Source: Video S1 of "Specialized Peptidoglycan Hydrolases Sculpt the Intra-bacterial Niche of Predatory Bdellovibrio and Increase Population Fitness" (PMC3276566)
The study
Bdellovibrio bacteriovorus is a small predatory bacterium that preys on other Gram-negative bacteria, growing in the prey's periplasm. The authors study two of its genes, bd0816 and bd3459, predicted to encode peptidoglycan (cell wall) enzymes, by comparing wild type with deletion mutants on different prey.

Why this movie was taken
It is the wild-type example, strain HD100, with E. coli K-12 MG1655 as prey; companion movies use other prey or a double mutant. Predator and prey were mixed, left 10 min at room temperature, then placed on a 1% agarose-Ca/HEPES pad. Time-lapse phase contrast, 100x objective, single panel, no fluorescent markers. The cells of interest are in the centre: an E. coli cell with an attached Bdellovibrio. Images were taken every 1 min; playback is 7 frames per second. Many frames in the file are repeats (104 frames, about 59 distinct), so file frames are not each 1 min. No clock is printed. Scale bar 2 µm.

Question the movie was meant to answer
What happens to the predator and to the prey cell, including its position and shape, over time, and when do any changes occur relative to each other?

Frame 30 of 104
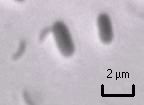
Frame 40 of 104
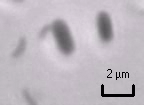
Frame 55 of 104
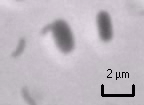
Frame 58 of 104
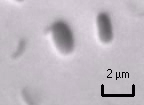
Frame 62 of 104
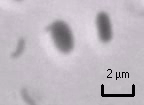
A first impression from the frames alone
Prey wall yields along the whole cell while most of the predator is still outside. Seen: by frames 40-55 the prey is shorter and broader, and its length-to-width ratio falls from well above 2 to about 1.9. The attached predator keeps most of its length outside until about frames 52-55, and the predator-free neighbour stays a slim rod. Established: Bd0816 and Bd3459 are predicted peptidoglycan enzymes. Inference: wall-modifying activity reaches the whole prey through the contact site before bulk entry, so rounding is not simply the prey making room for the predator's body. A tip already inside the prey cannot be excluded.

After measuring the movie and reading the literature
Prey rounds up before its predator enters
In this movie the E. coli prey gets shorter and wider for several minutes while the attached Bdellovibrio is still almost wholly outside, which is real in the pixels but already reported and counted in the source paper.

The observation is real in this movie, in one pair. The file holds about thirty one-minute images. The E. coli prey is a stable rod for five minutes (length/width 2.54 +/- 0.06), reaches about 2.25 at frame 40 and 1.97 at frame 51, and ends near 1.38. Half of the change is complete by minute 15. Until then the predator's free end has not moved in sideways; it jumps inward at minutes 16 and 17. The untouched neighbour stays near 2.2, and images matched on the neighbour still give 1.97 against 2.62. Width leads the tail's advance by 2.75 minutes (1.8-4.0), aspect ratio by 7.5. One measure is less clear: the exposed length shrinks slightly from about minute 13, which blur, the widening prey or a tip going in could each explain.

Repetition is limited. Of five wild-type pairs measured, three support the order: this one, A. baumannii in S2, where most of the rounding is done with the predator still 0.96 um out, and S9, where contours are contaminated by predator bases. S6 and S7 do not resolve it, and in S7 most rounding happens while the predator sinks in. Fitted leads in S2, S6 and S7 include zero. In the one double-mutant movie opened, the prey stays a rod through entry.

The best explanation is that the predator delivers wall-cutting enzymes through the contact site, and they loosen the wall cell-wide before the body goes in. The movie shows only the order; cause and tip position are untested here. Enzyme identity comes from the paper's mutants and expression experiment. Later studies argue that rounding is not just making room: predators lacking Bd3460 stay outside yet round their prey, and those lacking Bd0875 leave rounded, empty prey.

This is not new. The legend of this same movie says rounding begins just before invasion. The results give mean leads of 2.3 minutes for E. coli and 10.7 for A. baumannii, fifty cells each, and Figure 3C marks the frame. The discussion attributes rounding before entry to these enzymes and suggests it may be a by-product. The attachment and duration plots and Figure 4 do not plot rounding onset. What remains is a possible slower, earlier phase in one cell, weak because of focus changes and ordinary variation about the published mean. I score it low.

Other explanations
1) Focus/drift artefact: <5% for the steep phase (neighbour stays near 2.2; matched images still differ); about 30% as a contributor before min 12 (judgement). 2) Tip already inside in S1 when rounding starts: about 40%, compatible with the same enzymes; tail-distance loss over min 12-15 is weakly for it; not excludable. 3) Rounding only makes room for the predator's body: about 5%; half the change precedes the tail advance, the double mutant enters without rounding, and Bd0875/Bd3460 mutants round prey without being inside. S7, with rounding mostly during entry, would fit this rival. 4) General damage or turgor loss without wall enzymes: about 10%; the double mutant argues against it.

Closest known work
Nearest: PMC3276566 (opened, the source): same movie, event and enzymes, N=50; onset scored by eye. What is left as new: only a shape-and-tail curve for one cell. PMC4686830 (opened): Bd3460-deletion predators round up on contact and do not enter, yet prey round; the outer membrane may still be breached. PMC11003981 (opened): Bd0875 mutant gives 10.1% rounded, dead, empty bdelloplasts; differs because wild type here enters. PMC10225642 (opened by keywords): review, no rounding timing in the passage returned. PMC10127604 (abstract only): another secreted enzyme, Bd3285, shaping prey.

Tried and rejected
Focus as cause of the steep phase: rejected by neighbour-matched images. Tail-to-prey distance as an entry clock: weak, because blur and widening shorten it; tail x used instead, but the distance result is reported. Fitted leads against or not resolving the order: S2 -1.5 min (-7.0 to 5.2), S7 1.0 (-1.8 to 3.5), S6 left 2.0 (-3.5 to 8.5). In S2 the tail distance drifts down as the prey widens, so its support is by state, not by fit. S9 contours include predator bases; S6 cells touch; S3 automatic tail tracking often failed, so its entry was read by eye. First segmentation failed at file frame 76 and was replaced. My first report counted 3 of 4 other wild-type movies; the new test narrows that to 2 of 4.

